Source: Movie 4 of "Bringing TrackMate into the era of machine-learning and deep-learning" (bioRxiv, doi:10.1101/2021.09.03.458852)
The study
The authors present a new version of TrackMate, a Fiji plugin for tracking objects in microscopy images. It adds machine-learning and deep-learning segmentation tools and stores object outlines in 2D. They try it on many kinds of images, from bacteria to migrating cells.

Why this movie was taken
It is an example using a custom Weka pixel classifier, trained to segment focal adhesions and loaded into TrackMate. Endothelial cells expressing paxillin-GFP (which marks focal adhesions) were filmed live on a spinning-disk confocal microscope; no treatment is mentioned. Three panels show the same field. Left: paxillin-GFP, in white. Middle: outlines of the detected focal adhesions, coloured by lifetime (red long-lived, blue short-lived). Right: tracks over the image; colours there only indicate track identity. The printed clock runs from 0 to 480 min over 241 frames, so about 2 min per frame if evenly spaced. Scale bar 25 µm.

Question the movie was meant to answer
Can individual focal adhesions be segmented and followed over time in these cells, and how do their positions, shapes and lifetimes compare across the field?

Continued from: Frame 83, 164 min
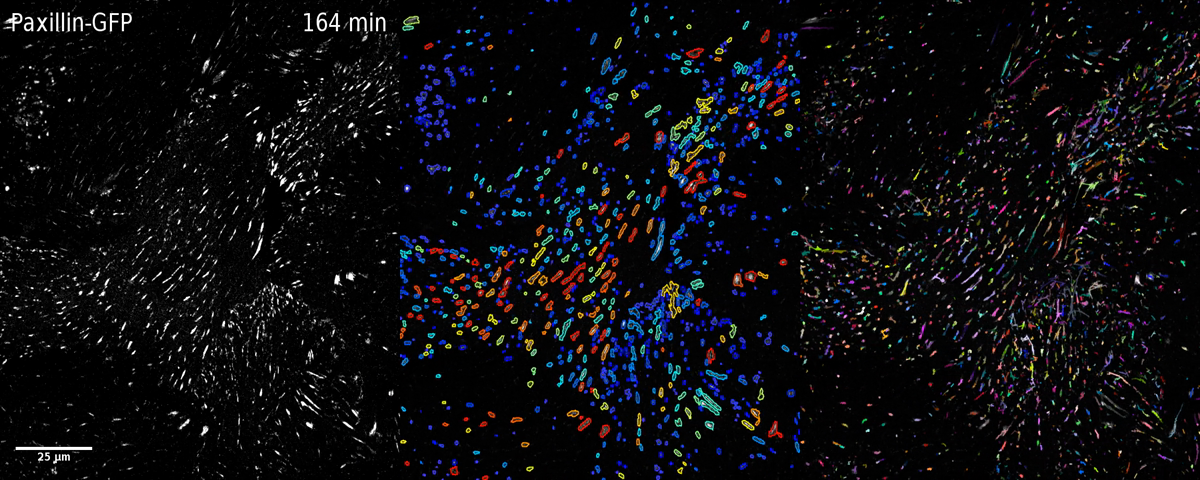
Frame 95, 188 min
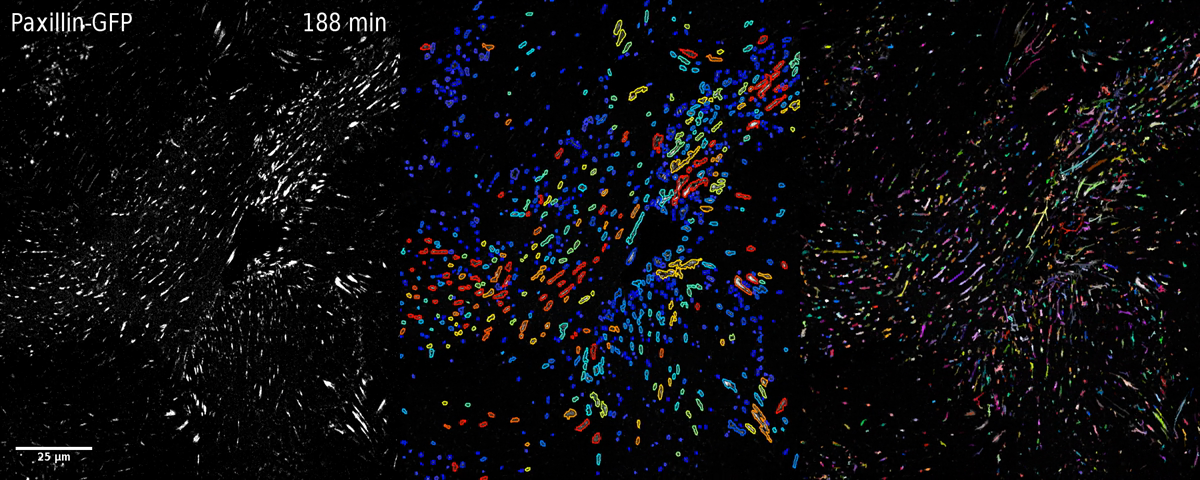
The advancing cell passes its trailing-edge load inward again. The plaque that I said had inherited it shortens from about 13 µm and is gone by 176 min. Only afterwards, around 180-184 min, do two elongated plaques line up roughly 6-8 µm nearer the core. That delay and shift fit a margin that recoils until new anchors grow under tension, so these loaded anchors are relay points rather than permanent grips.

The neighbour below keeps pushing. Its short-lived rim shifts about 10 µm toward the core, and several long-lived anchors on that side of the array disappear, so the core is no longer fully spared. At the same time the core cell's probable nucleus drifts several micrometres away from this neighbour, and most of its new long-lived anchors form on the far side of the array. The cell is therefore renewing its grip ahead and losing it behind, so the neighbour may simply be following it, though underlap or displacement remains possible. At the fan's tip, the longer-lived patch moves several micrometres forward and turns from steep to nearly horizontal, probably because new contacts join its merged outline as others disassemble.

After 184 min, the upper neighbour adds a burst of short-lived contacts beyond its tip, while its long-lived anchors stay nearly in place.

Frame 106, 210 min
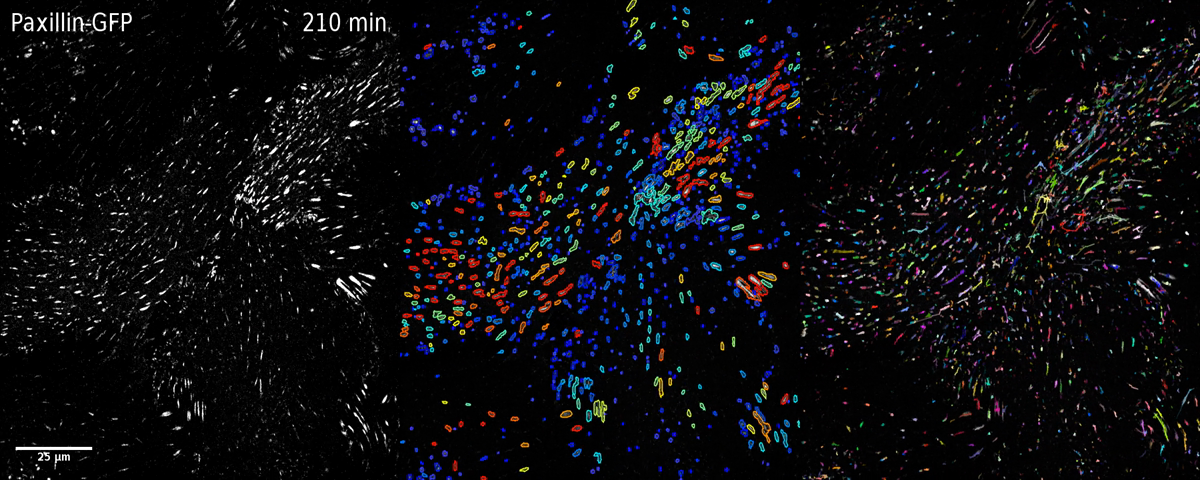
The three cells close the opening between them, and the contact zone is then rebuilt. By 196 min short-lived contacts fill its roughly 20 µm width. Many extend from the upper neighbour's tip, probably as protrusion, although the lower neighbour may contribute. The two margin plaques that appeared at 180-184 min do not last: the longer one first seems to lengthen, partly through merged outlines, then breaks up by about 202 min, as expected if the closed gap leaves that edge unloaded.

From about 202 min, larger adhesions line the upper neighbour's lower border. That border then swings from oblique to nearly horizontal, vacating some newly covered ground. The fan's tip patch fragments from 196 min and is lost by 206 min, and contacts behind it thin out. The lower neighbour's diffuse paxillin still fills the ground beneath them, so its push has stalled and it is losing grip without withdrawing its body.

Farther out, the bright, long-lived plaques on the vacated side lengthen and gain companions in a radial spread, probably under rising tension. Most core anchors stay put.

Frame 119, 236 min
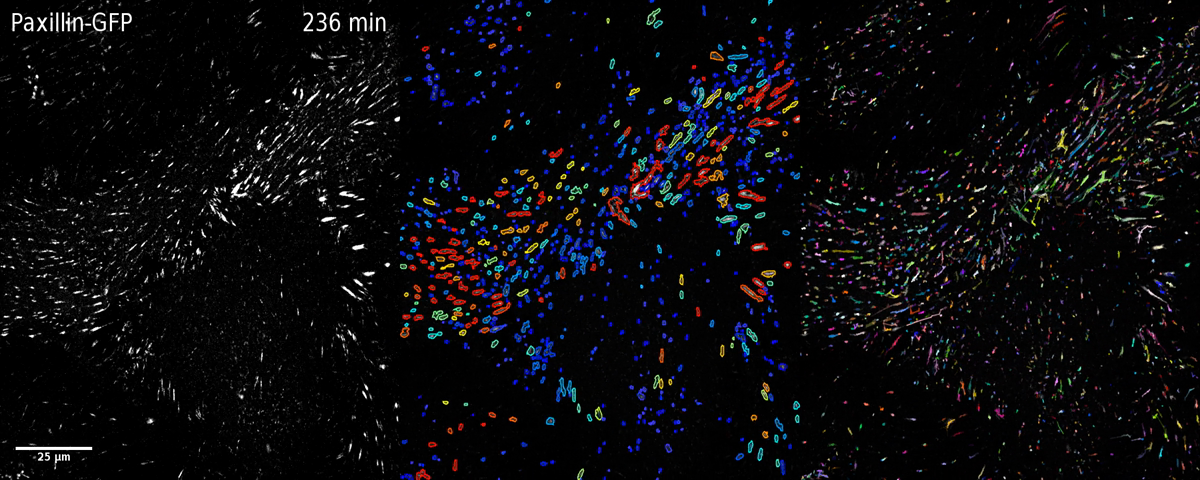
The contact zone now sorts into a sparsely attached interior with anchors concentrated around its edge. Short-lived contacts below the upper neighbour's tip thin out, mostly by about 224 min, leaving an arched border from the tip to the radial plaques on the far side. The interior is not empty: diffuse paxillin and tiny dots still fill its lower part almost unchanged, well above the level of the earlier cell-free gaps. The lower neighbour therefore stays spread there but gives up most adhesions beneath its body.

At the tip, a shorter-lived merged cluster gives way around 224 min to elongated, long-lived adhesions, several micrometres nearer the core, that persist to 236 min. The border beside them recedes, so the pull probably becomes focused at this corner.

The core cell's lower plaques facing the zone shift inward by roughly 10 µm, faster after 224 min, as expected of a retracting margin. The long-lived anchors it loses lie mainly on this side, while about three quarters of its array persists. Across the arch, the bright radial bundle shrinks to fewer plaques, so the rising tension I inferred there was not sustained.

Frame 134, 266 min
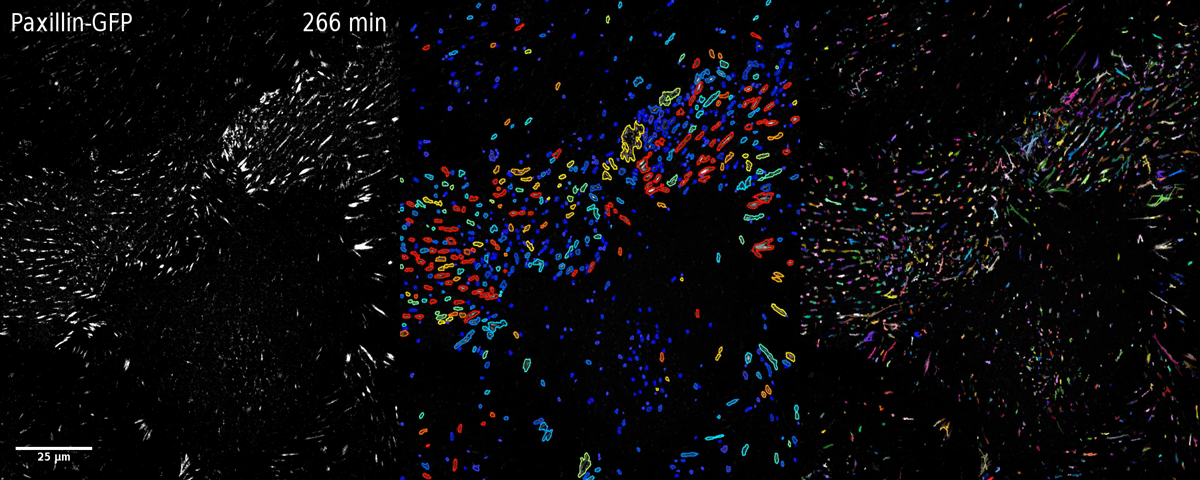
The upper neighbour turns its protrusive activity away from the sparse interior and toward its upper-left flank. From about 256 min, dense short-lived contacts crowd that flank, and by 266 min they form a rounded front roughly 10 µm farther out. Long-lived anchors along the opposite, lower border mostly stay put, so the cell probably pushes from one side while still gripping on the other. A large intermediate-lifetime outline at this front has grown from a small patch first seen around 252 min. It probably merges many small contacts, so its lifetime reports the patch rather than one adhesion.

The core cell is reshaping instead of simply withdrawing. Its lower flank retracts about 15-20 µm, mostly by 252 min, while short-lived contacts flare at the margin facing the interior around 252 min, then thin into a curved rim, suggesting brief protrusion that stalls. Beside the tip, two long-lived plaques shrink almost in place, whereas the main cluster persists, so the pull I thought was focused at that corner is probably being partly released.

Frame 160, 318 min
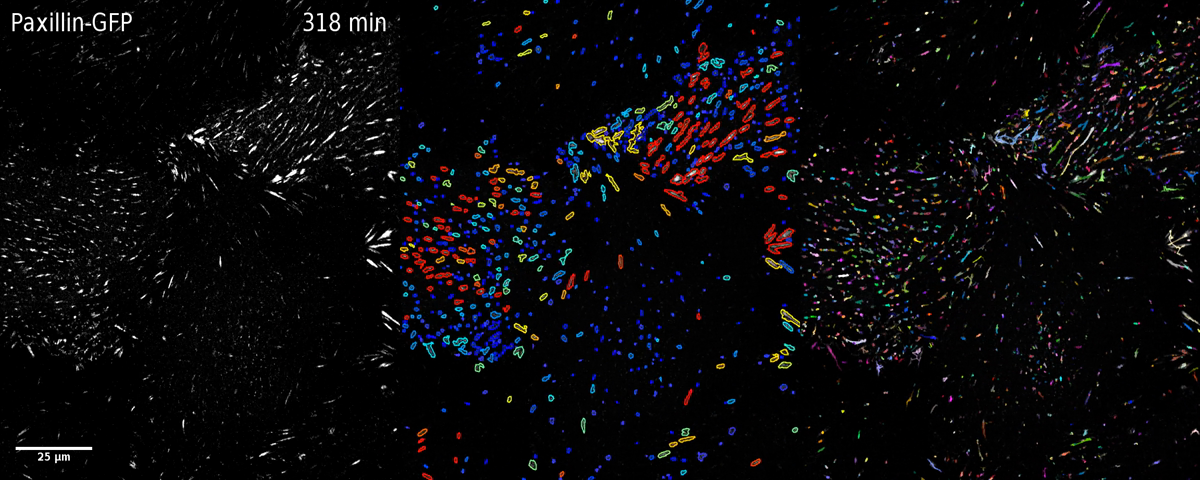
The core cell switches its protrusion from the side facing the sparse interior to its lower flank. The curved rim does not stay stalled as I suggested: its lower part creeps forward about 5 µm by 284 min, while elongated contacts line the interior-facing side. After 300 min that side thins and withdraws roughly 15-20 µm. Below, the corner cluster is left outside the retreating array and is largely gone by 300 min, then a burst of short-lived contacts advances about 20 µm into that ground by 318 min. About half of its long-lived anchors persist in place through this reshaping.

The upper neighbour's rounded front narrows to a point, its tip gaining about 12 µm, mostly by 300 min. Crowded dots give way to elongated, long-lived plaques roughly aligned with the tip, as expected when actomyosin pulls contacts along one axis. The patch outline moves with the tip, so it is tracking turnover.

Across the interior, the radial bundle splays into more plaques but also shifts several micrometres outward, and diffuse paxillin between it and the interior falls to nearly the level of empty ground. Its cell is therefore probably pulling back under tension from the interior. The lower neighbour stays spread beneath a thinning field of small contacts.

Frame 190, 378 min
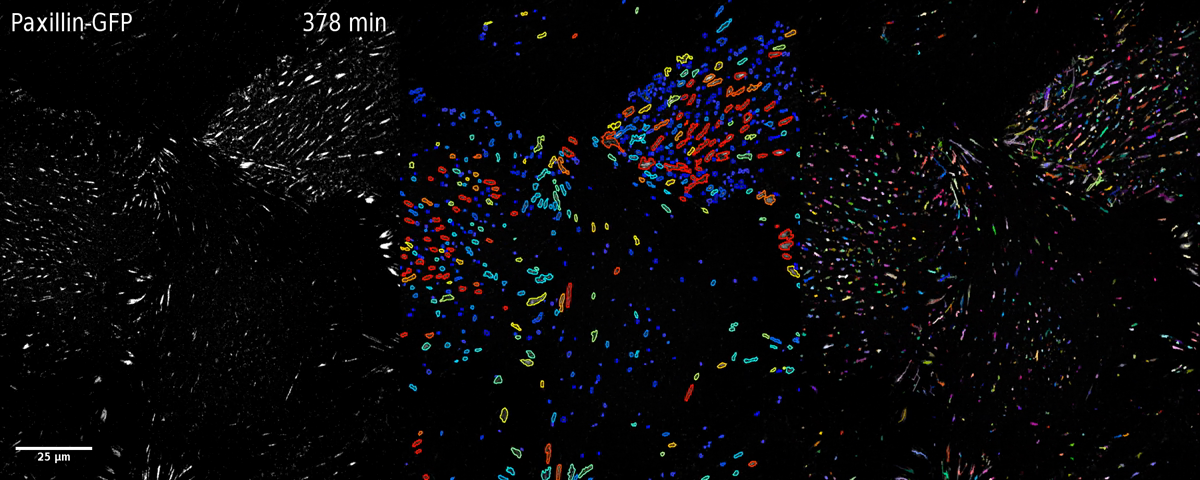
The core cell turns its protrusion again, away from the lower flank and toward its upper side. The lower push first gains only about 5 µm, and its dots give way to elongated contacts. After about 348 min that flank thins out, leaving scattered plaques, so the reorientation I described at 318 min was temporary. Meanwhile short-lived contacts burst near the upper interior-facing side at about 348 min, and a cluster beside them persists from 358 min, perhaps as contacts mature under tension. By 368 min new short-lived contacts form an arched upper rim, which ends roughly 10-15 µm ahead of the old border. Only about half of the long-lived anchors last through these turns, but those hold their places and probably still provide traction.

The upper neighbour's tip stalls, then recedes slightly. Its merged patch breaks up while a long-lived anchor holds the tip, and short-lived contacts fill both flanks, broadening the wedge.

Across the interior, the radial plaques move out to the far edge as stubs and the lower ones disappear, so that margin keeps retreating rather than building tension. At the bottom, elongated plaques gather into a fan, perhaps another cell's edge.

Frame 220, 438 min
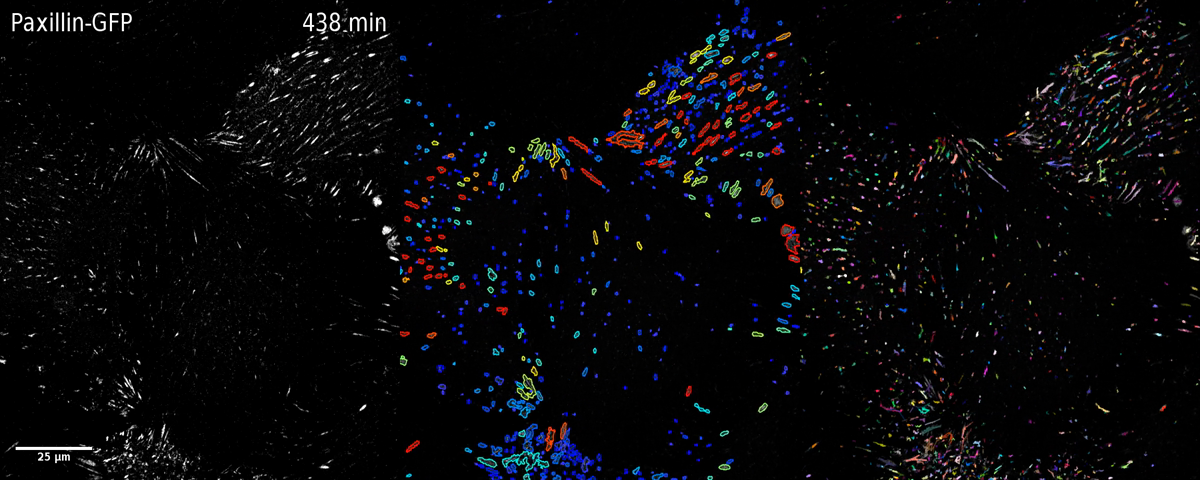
The core cell loses about half of its long-lived anchors, mainly on the side facing the interior, and withdraws from that side: its brighter diffuse footprint recedes by roughly 15 µm. The upper neighbour keeps nearly the same number of adhesions, so general dimming does not explain the loss. The arched upper rim thins by 398 min, so that protrusion was transient. A tall pair of anchors between core and interior shrinks from about 408 min and is gone by 438 min.

At the upper corner, the contact cluster becomes a fan of elongated plaques, with long-lived oblique ones beside it, probably under focused tension. The fan's two arms splay toward the core cell on one side and the interior on the other, so two cells may be pulling on this corner. At the lower corner, short-lived contacts arise around 398 min and a longer-lived cluster consolidates there, staying in place as dots form beyond it. It could belong to either cell. The interior itself is still filled by the faint, sparsely attached lower neighbour.

From 418 min, the bottom cell bursts into short-lived contacts, gaining roughly 10 µm and nearly meeting the lower corner. This supports it being a separate cell edge. The upper neighbour's outer flank recedes slightly, leaving a slender tip held by long-lived, probably merged, adhesions.

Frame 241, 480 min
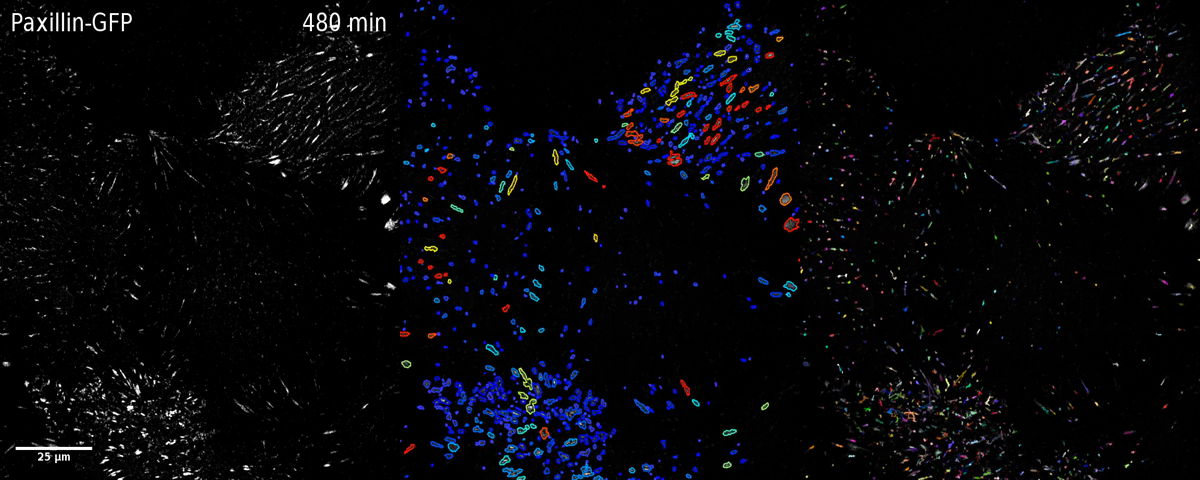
The bottom cell dominates the end of the movie with a broad protrusive burst. Short-lived contacts reach the lower corner by 444 min, spread along its left side by 460 min, then fill its right side, forming a crowded field about 60 µm wide. The longer-lived corner cluster stays in place and lengthens, partly by merging outlines, as contacts build around it. That corner, which I tentatively gave to the core or interior cell, may belong to the bottom cell. Because filming stops at 480 min, late-forming contacts can only score short lifetimes, so their true stability is unknown.

The core cell keeps losing long-lived anchors, and its upper-corner fan thins to a few plaques, suggesting that focused tension eases. Above it, short-lived contacts appear from about 460 min and extend across some 25 µm of previously bare ground, either its own protrusion or an incoming neighbour's.

The upper neighbour's tip anchor splits and its slender tip blunts, while small contacts fill its lower flank.

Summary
Endothelial cells grip the matrix through paxillin-containing adhesions, which they build under protrusions and dismantle as they move. Faint diffuse paxillin also shows cell bodies, with a dark oval that is probably the nucleus. A well-spread cell moves its body about 45-50 µm away over the first hour, while another advances from the upper right into the space it leaves. Short-lived contacts form at this cell's front while long-lived anchors stay in place behind, so it gains ground by adding contacts. The gap grows until about 64 min, is then pinched from both sides, and is nearly closed by 100 min. The advancing cell's rear snaps inward by about 25 µm around 104-112 min, and its nucleus travels some 45 µm over the stationary anchors between 100 and 172 min. A few elongated rear plaques appear to bear the load in succession until about 184 min, and neighbours from above and below fill the new opening by 196 min. By 236 min the lower neighbour has lost most adhesions beneath its body while staying spread. The core cell, the former advancing cell, then protrudes from different sides in turn, and after 378 min loses about half of its remaining long-lived anchors as it withdraws from the interior. A broad burst of short-lived contacts from the bottom cell ends the movie. Actin, force and borders are unlabelled, so tension, nuclei and some cell assignments remain inferences.

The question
The movie answers this largely yes, with limits. Many separate adhesions can be outlined and followed, and their lifetimes differ by place: long-lived anchors fill the core array (70, 148 and 236 min), while short-lived contacts crowd protruding flanks and the final burst (70 and 480 min). Between 120 and 360 min, over half of the outlines carry the shortest-lived colours, with a median length near 1.8 µm; about an eighth carry the longest-lived, near 4 µm. Long-lived core anchors that survive usually shift by less than about 1 µm between notes. Still, some compact ones persist and some long-lived clusters slide (70-100 min), so neither shape nor immobility defines stability. Crowded contacts merge and split (48, 64 and 196 min), so some lifetimes describe patches. Filming also truncates lifetimes at 0 and 480 min. The colours carry no scale and no hand-checked tracks are shown, so accuracy cannot be judged.

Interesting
1. Long-lived adhesions repeatedly appear where a front slows or meets a neighbour (24-40, 92-100 and 144 min). Stalling may let actomyosin mature them, or stable adhesions may halt the front. Moderately sure of the association, not of the direction; in other cells, growth depended less on tension than on actin flow [PMC3726642]. Image actin and a membrane marker with traction force, and block protrusion locally.

2. Trailing-edge plaques succeed one another. One grows from about 4 to 11 µm (120-134 min) and is lost by 162 min as the next lengthens; new ones form 6-8 µm inward by 184 min. This suggests load transfer. Fairly sure of the sequence, less of the mechanism. Cut one plaque's stress fibre by laser and watch its neighbours with a talin tension sensor.

3. The core cell appears to protrude from the interior-facing side (252 min), lower flank (318 min) and upper side (368 min) in turn. Protrusive regions may compete for Rac activity or membrane. Low to moderate confidence, because neighbours may overlap its edges. Use mosaic labelling and a Rac biosensor, then activate Rac optogenetically on one side.

